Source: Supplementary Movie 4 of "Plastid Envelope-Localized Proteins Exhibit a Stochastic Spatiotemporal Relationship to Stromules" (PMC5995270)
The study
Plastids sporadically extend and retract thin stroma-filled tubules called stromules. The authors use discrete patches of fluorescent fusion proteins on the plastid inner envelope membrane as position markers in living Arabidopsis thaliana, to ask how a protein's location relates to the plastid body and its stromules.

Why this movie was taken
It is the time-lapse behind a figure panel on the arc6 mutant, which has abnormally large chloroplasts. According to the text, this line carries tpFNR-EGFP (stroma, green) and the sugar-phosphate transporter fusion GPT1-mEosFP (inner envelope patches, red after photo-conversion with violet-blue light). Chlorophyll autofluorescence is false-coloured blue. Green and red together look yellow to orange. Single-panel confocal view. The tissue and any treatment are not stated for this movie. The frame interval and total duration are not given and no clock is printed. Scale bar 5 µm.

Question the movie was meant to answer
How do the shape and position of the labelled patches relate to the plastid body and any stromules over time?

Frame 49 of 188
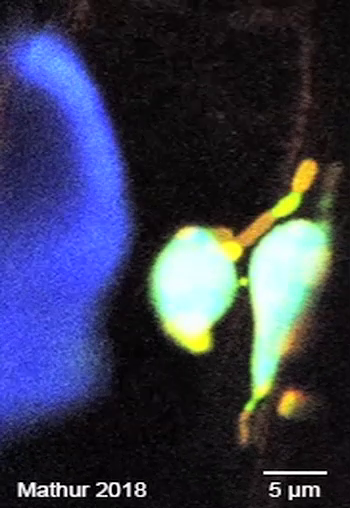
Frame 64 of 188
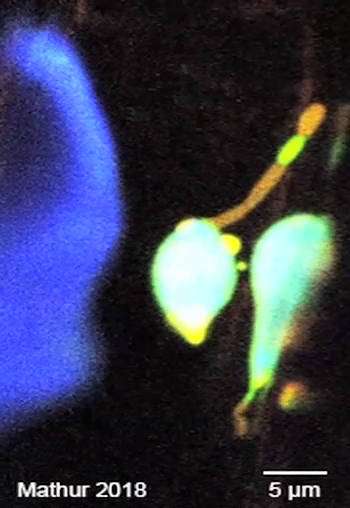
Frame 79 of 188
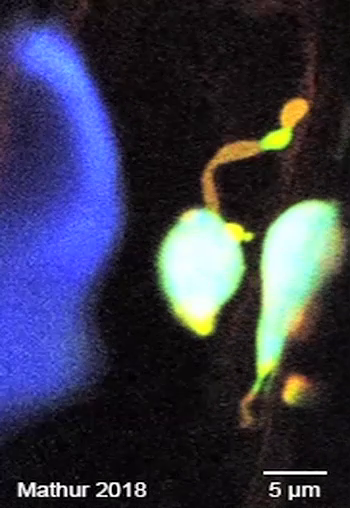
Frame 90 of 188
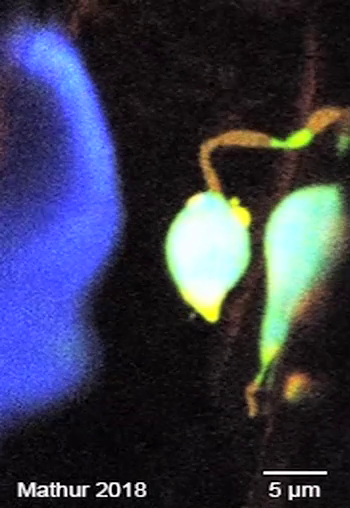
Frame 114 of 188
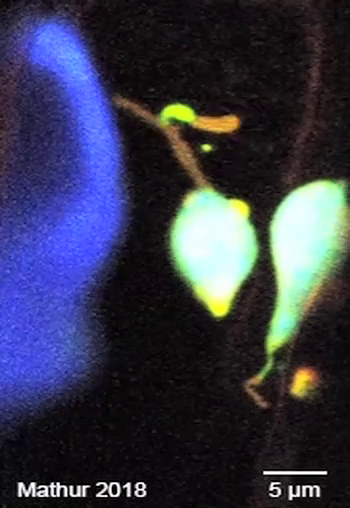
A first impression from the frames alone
An FNR-rich, GPT1-poor segment keeps its identity through stretching, folding and passage of a fork. Seen: from unfolding to the end, one bright FNR segment of about 3-4 µm lies between two GPT1-rich stretches, with sharp edges, while the basal domain changes length several-fold. Established: soluble stroma and inner-membrane proteins normally can diffuse over micrometres, so a lasting alternation needs a barrier, a width difference or an immobile protein assembly. Inference: GPT1 assemblies may narrow the tubule and squeeze stroma into the unoccupied stretch, so membrane patches could set where stroma resides. GPT1 cannot be sorting simply to curvature, since this equally tubular segment has little of it.

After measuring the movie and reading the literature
Some membrane patches keep stroma out of stromules
In five of five red-coated tubule stretches measured in three other movies, the plastid's internal fluid was faint or undetectable where an overexpressed membrane protein covered the tube, which may explain why one short fluid-filled stretch stays distinct while its tube stretches and folds.

Stromules are thin tubes drawn from plastids and normally filled with stroma. The first reader saw a green, stroma-rich stretch between two orange, transporter-rich stretches and suggested that transporter patches set where stroma sits.

The tests that would settle this, FRAP and electron microscopy, cannot be run on these files. Two parts of the observation also fail. Red is no lower in the green stretch than in its flanks (184 against 188), with green clipped, so 'GPT1-poor' is not shown. The 'fork passage' is an arm swinging across to another branch.

The alternation itself is real, in one stromule. Over 67 cleanly tracked frames the green stretch keeps an area near 2.5 um2, while the basal orange stretch lengthens from 7 um at frame 64 to about 10.5 um at frame 139, starting from roughly 2 um by hand estimate. Later sizes are less certain and slightly larger.

In the other three movies, five of five red tubule stretches measured have little green. The clearest is a red patch on a green bridge: green drops from 254 to 69 and the patch keeps its length over 226 sampled frames. In the same movie a red tubule shortens and thickens and stays dark in green while a green spot persists at its tip. In two of the five stretches residual green is above background, so a thin stroma thread is possible. In Movie 4 green simply tracks red in the orange stretches, which is consistent with absent stroma but does not prove it.

This is not a rule for all patches. Yellow domains, bright in both channels, occur in every sampled Movie 4 and Video 3 frame (2-7 each).

Narrowing of the tube is a poor explanation. The bridge patch is at least as wide as its left green neighbour in 61 of 68 frames, and one red tip in Video 1 is wider than its green neck. In Movie 4, however, the basal stretch is thinner than the segment at frames 64 and 139. I infer filled or zippered lumen, since overexpressed inner-envelope fusions are reported to form extra internal membrane layers.

The source paper already stars this segment in Figure 3E, reports protrusions with no stroma or stroma only at the far end, and calls the patches artefacts. What is left is measurement and a caution: these patches may change the tubule interior they are meant to mark. Interest is modest.

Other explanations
1. Narrowing by GPT1 (first reader), about 15%. For: the basal stretch is 0.3-0.6 um apparent width at frame 64 against about 1 um in the segment, and about 0.8 against 1.0-1.1 at frame 139. Against: Video 1 right plastid, 1 of 1, red tip about 0.95 um, green neck about 0.4-0.7; Video 3 bridge, red width at least the left green width in 61 of 68 sampled frames, medians 6 px against 5 and 6 px, so no narrowing; Movie 4 frame 97, orange beside the segment about 1.05 um and tip about 1.2. All widths are near the optical limit and clipped, and they measure outside width, not lumen.
2. Stroma present but merely weak (a thin continuous thread), about 15%. For: in Video 2 and Video 1's right tip the residual green is above background. Against: residual could be crosstalk. Not separable here.
3. Display or spectral effect with equal stroma everywhere, about 3%. Against: separate channels; green falls about fourfold across the Video 3 bridge patch.
4. Immobile FNR aggregate, about 4%. For: stable area and sharp edge. Against: green also fills uncovered stromules in Videos 1-3.
5. A native barrier independent of the fusion artefact, about 3%. Against: measured boundaries coincide with fusion patches; no line without the fusion was filmed.

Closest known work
PMC5995270 (source, opened): same segment, same low-stroma remark; lacks the measurements and the pocket reading. It is the nearest known result.
PMC4719081 (passages opened): inner-envelope fusions such as AtTIC40:GFP, overexpressed, form multiple membrane layers inside the envelope; membrane fusions zipper, clump and form protrusions; fluorescent protein flow inside one plastid compartment is undisputed. It does not measure stroma between patches on a moving stromule.
Left as new: only the numbers (area over 67 frames; green in 5 red stretches; widths), and an untested pocket idea. PMC10726010 was seen as an abstract only. Breuers 2012 and Singh 2008 were not opened.

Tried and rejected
First segmentation locked onto the blue chloroplast edge, discarded. Second: only frames 46-115 used, 67 frames. Third: clean for 49-115, leaks later. Unmixing red in the segment was not attempted because green is clipped. The ratio drift 0.75 to 0.84 in orange stretches was not resolved between faster red fading and chlorophyll overlap. A general claim that patches exclude stroma was dropped after yellow domains were counted; the red list in a check also includes cell-wall signal in Video 2, so it is not used as a patch count. Literature searches for an independent report found none.

